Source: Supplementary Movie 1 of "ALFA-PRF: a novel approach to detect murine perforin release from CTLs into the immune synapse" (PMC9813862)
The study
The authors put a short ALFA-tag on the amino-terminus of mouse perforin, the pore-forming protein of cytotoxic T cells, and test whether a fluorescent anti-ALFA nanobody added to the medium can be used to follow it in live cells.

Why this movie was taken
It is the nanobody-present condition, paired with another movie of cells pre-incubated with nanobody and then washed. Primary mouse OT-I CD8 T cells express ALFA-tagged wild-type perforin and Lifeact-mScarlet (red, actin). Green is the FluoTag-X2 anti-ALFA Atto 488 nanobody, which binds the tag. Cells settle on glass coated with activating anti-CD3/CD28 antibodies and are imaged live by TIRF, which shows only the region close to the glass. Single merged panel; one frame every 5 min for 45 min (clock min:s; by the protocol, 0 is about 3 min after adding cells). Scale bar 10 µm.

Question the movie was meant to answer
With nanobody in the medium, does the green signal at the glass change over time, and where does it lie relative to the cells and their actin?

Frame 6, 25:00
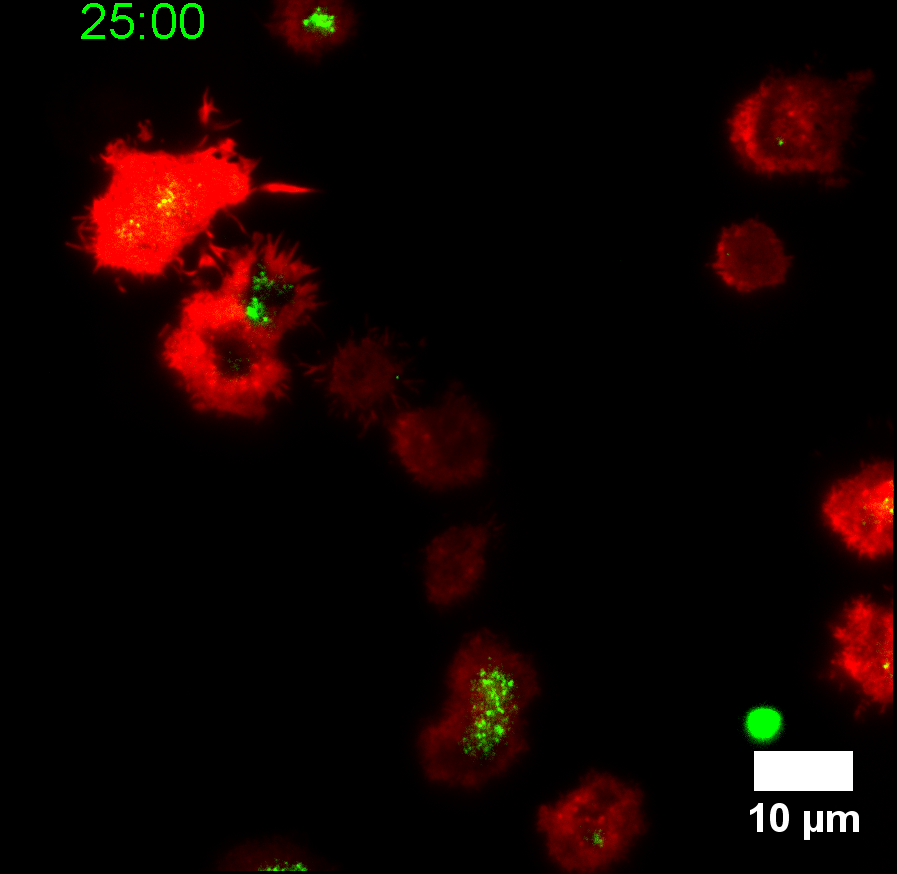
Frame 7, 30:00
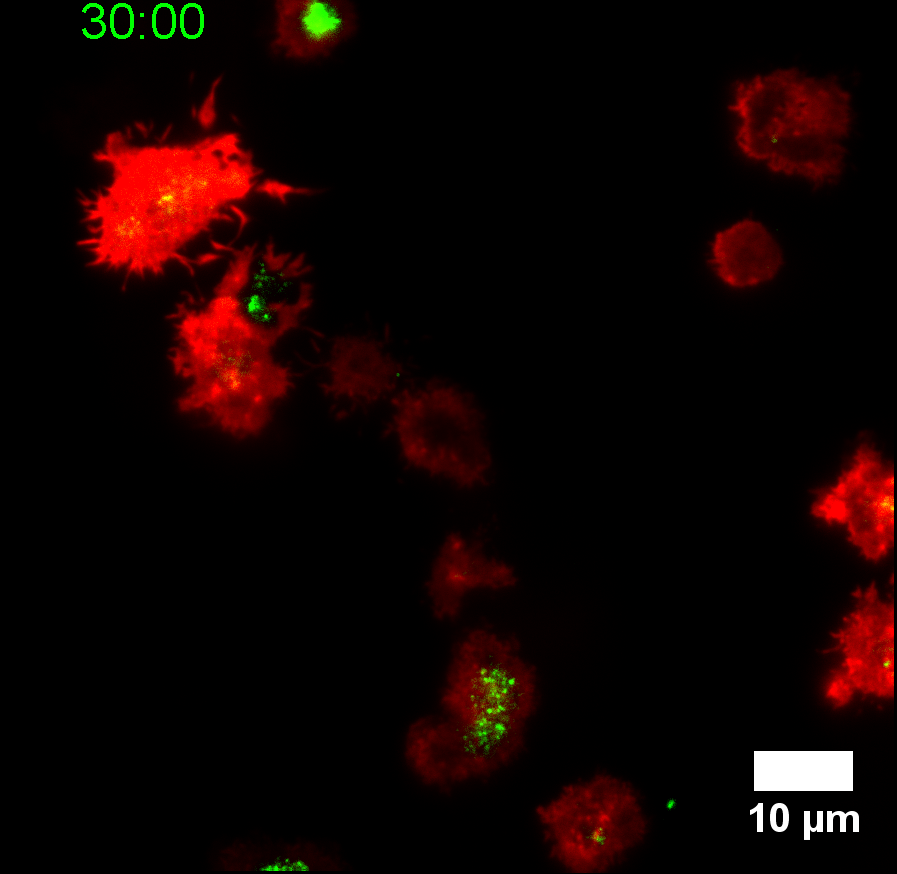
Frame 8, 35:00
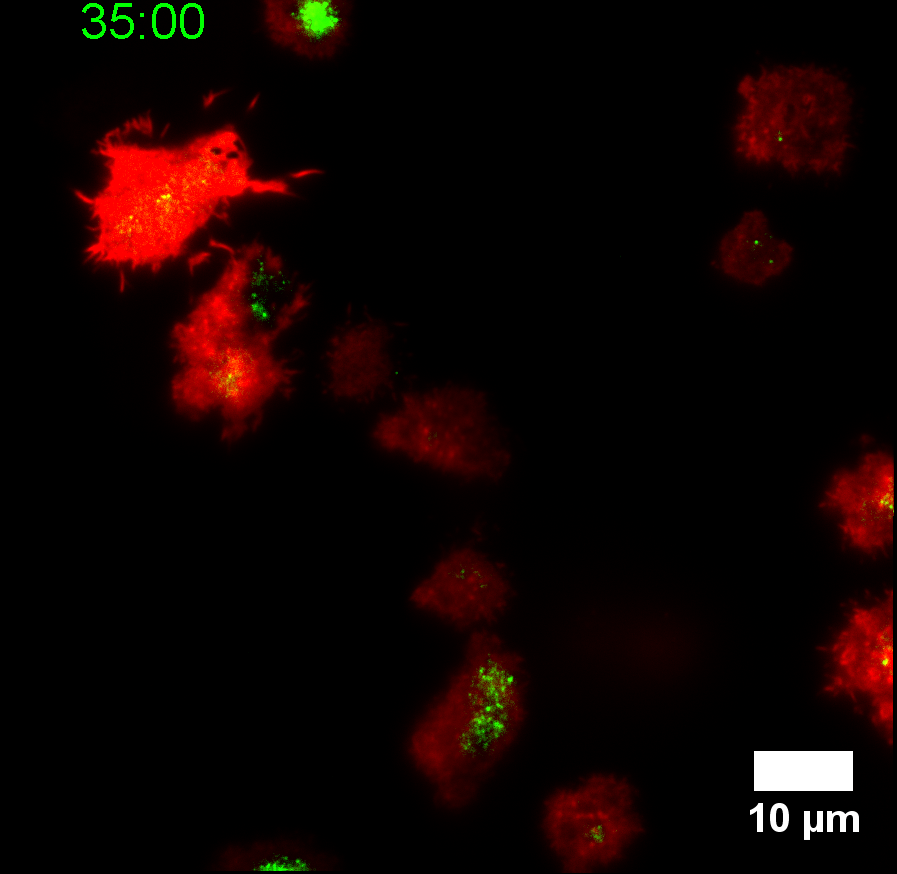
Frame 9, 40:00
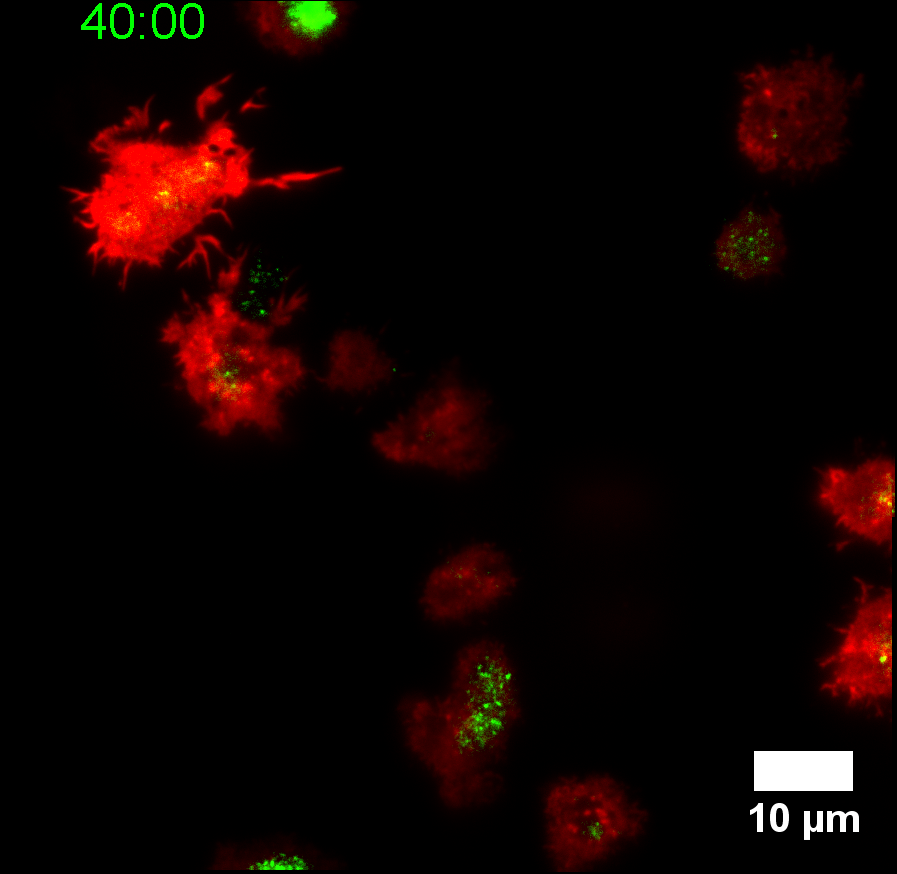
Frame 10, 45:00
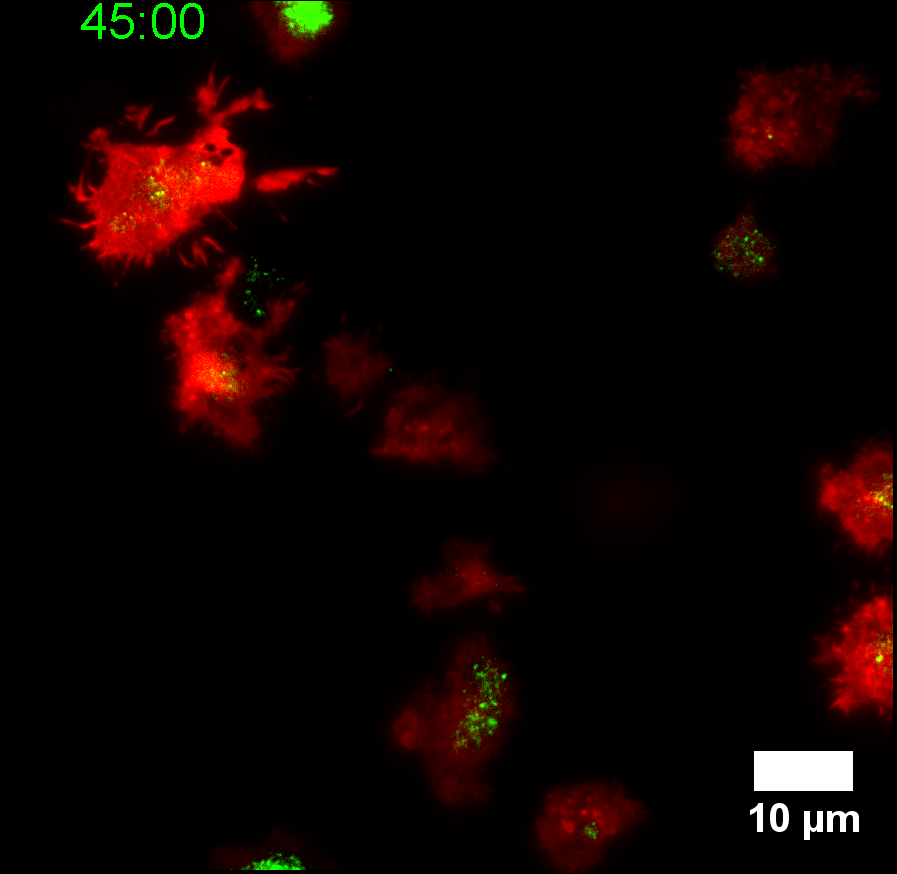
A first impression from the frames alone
A perforin deposit stays in place after its cell's actin has left it. Seen: actin thins around the older nanobody deposit from 30:00, and by 40:00-45:00 the deposit lies almost bare between actin fingers, with a similar spot pattern in both frames and slow dimming. Inference: released tagged perforin is held on the glass or on left-behind membrane, and is not carried in endosomes. Known: killer T cells can leave cytotoxic particles on artificial surfaces. A live view of a cell leaving such a footprint and walking off is informative, because perforin that stays active could persist at a vacated site. An actin-poor but still attached membrane is not excluded.

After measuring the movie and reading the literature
Some released perforin stays where actin has gone
At one killer-cell contact in one movie, a few dots of released perforin stayed fixed on the viewing plane after the cell's actin had largely left them, while about nine tenths of the displayed perforin signal there disappeared.

Two tests the claim needs could not be run: nothing here marks membrane, and nothing tells outside from inside. Whether the perforin lies on bare glass therefore stays open.

In one contact, beside the brightest cell, an actin ring forms by 5 min and labelled perforin collects in its centre. From 20 min the contact spreads down and left, and at 25 min a second actin-cleared ring with faint green appears. By 40-45 min the first deposit lies in a gap between finger-like actin remnants.

The actin loss is real. Red over the site falls from 136 at 15 min to 5 at 45 min, and between the spots it is no brighter than the glare at equal distance from other actin edges. Frames shift by up to 4 pixels, as expected of stitched tiles; I corrected this with deposits under other cells. Nine of 13 spots at 30 min are still within 0.14 um at 45 min; four are not. Offset patterns match 5-9% of the time.

The deposit as a whole did not stay. Its displayed green fell 91% from 15 to 45 min, and its centre shifted about 1.6 um toward the new contact by 25 min, then partly back as the bright patch faded. In Movie 1 other deposits changed by -51% to +42% while this one lost 83%. Yet Movie 4 has deposits losing 61-65% with red still present, so the loss cannot be tied to the cell moving away. Surviving spots dim much like those of the attached lower cell, but more than those of the bright cell.

Two results weaken the left-behind reading. Spots under the attached lower cell are just as fixed. And Movies 4 and 7 show deposits growing under almost invisible Lifeact, so missing red does not prove a missing cell. Two overlapping cells also remain possible. No second clear case was found among 78 patches in three movies.

The paper prints this field in Supplementary Figure 4 only to show signal rising. Mouse killer T cells are already known to leave puncta attached at release sites in live TIRF, and perforin stays on surfaces after killer cells are removed. What is left is one live example, without forced detachment, of a known behaviour.

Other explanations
1. Thin actin-poor membrane still covers the spots (about 30%). For: fingers border the site; Movies 4 and 7 have deposits growing under almost no visible red, so 'no red' does not mean 'no cell' here. Against: the actin rim is lost on one side.
2. Two cells, one of which withdrew (about 20%; compatible with the best reading). For: a sharp bright/dim boundary in red at 10-15 min. Against: one outline and one ring at 5 min; area in the window 179 to 208 um2 from 5 to 20 min with no doubling, though the window also holds part of a neighbour.
3. Endosomes or granules carried by the cell: unlikely for the fixed spots; open for the bright patch that shifted and vanished.
4. Drift, stitching or focus: real shifts, corrected; cannot make one site change shape. Rejected for the spots.
5. Bleaching or display floor: enough for single-spot dimming; probably not for the whole loss, but Movie 4 shows 61-65% losses elsewhere, so a cause tied to leaving is not shown.
6. Nanobody clumps: free green balls occur at 10 and 25 min, but this deposit grew inside an actin-cleared centre and the washed control lacks it.

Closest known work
Nearest opened: PMC8873490 (passages): mouse killer T cells, live TIRF, secreted puncta persist at fusion sites and are read as particles attached to the bilayer; also particles stained after cells are washed away. Differs: granzyme B, WGA and TSP-1 rather than perforin; no cell shown leaving in the passages read.
PMC7519227 (passages): human NK cells detached from slides leave perforin at their marked footprints; differs by fixed endpoint and forced detachment.
PMC7505973 (passages): summary of Balint 2020; perforin- and granzyme-positive particles stay on the bilayer after T-cell removal, still present and active at 20 min; original paper not opened.
PMC13035909 (word search only): nothing on vacated sites in the one hit.
PMC6748831 and PMC9203538 (abstracts only): T cells shed vesicles into the synapse.
PMC9813862: source paper.
Left as new: a live view, in one contact, of tagged mouse perforin spots staying as actin leaves without forced removal.

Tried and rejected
The lone spot as drift marker: its box was empty until 40:00, so the lower deposit and bright cell were used. Whole-frame phase correlation was pulled toward zero shift, especially in green. Scan hits in Movie 4 where green appears as red falls are mostly late, small patches and were not counted as repeats. Bare green patches in Movies 4 and 7 looked like footprints but grow in place under little visible red, one inside a faint ring, so they fit cells with low Lifeact. The idea that heavy loss marks the vacated site was dropped because other deposits in Movie 4 also lose 61-65%.

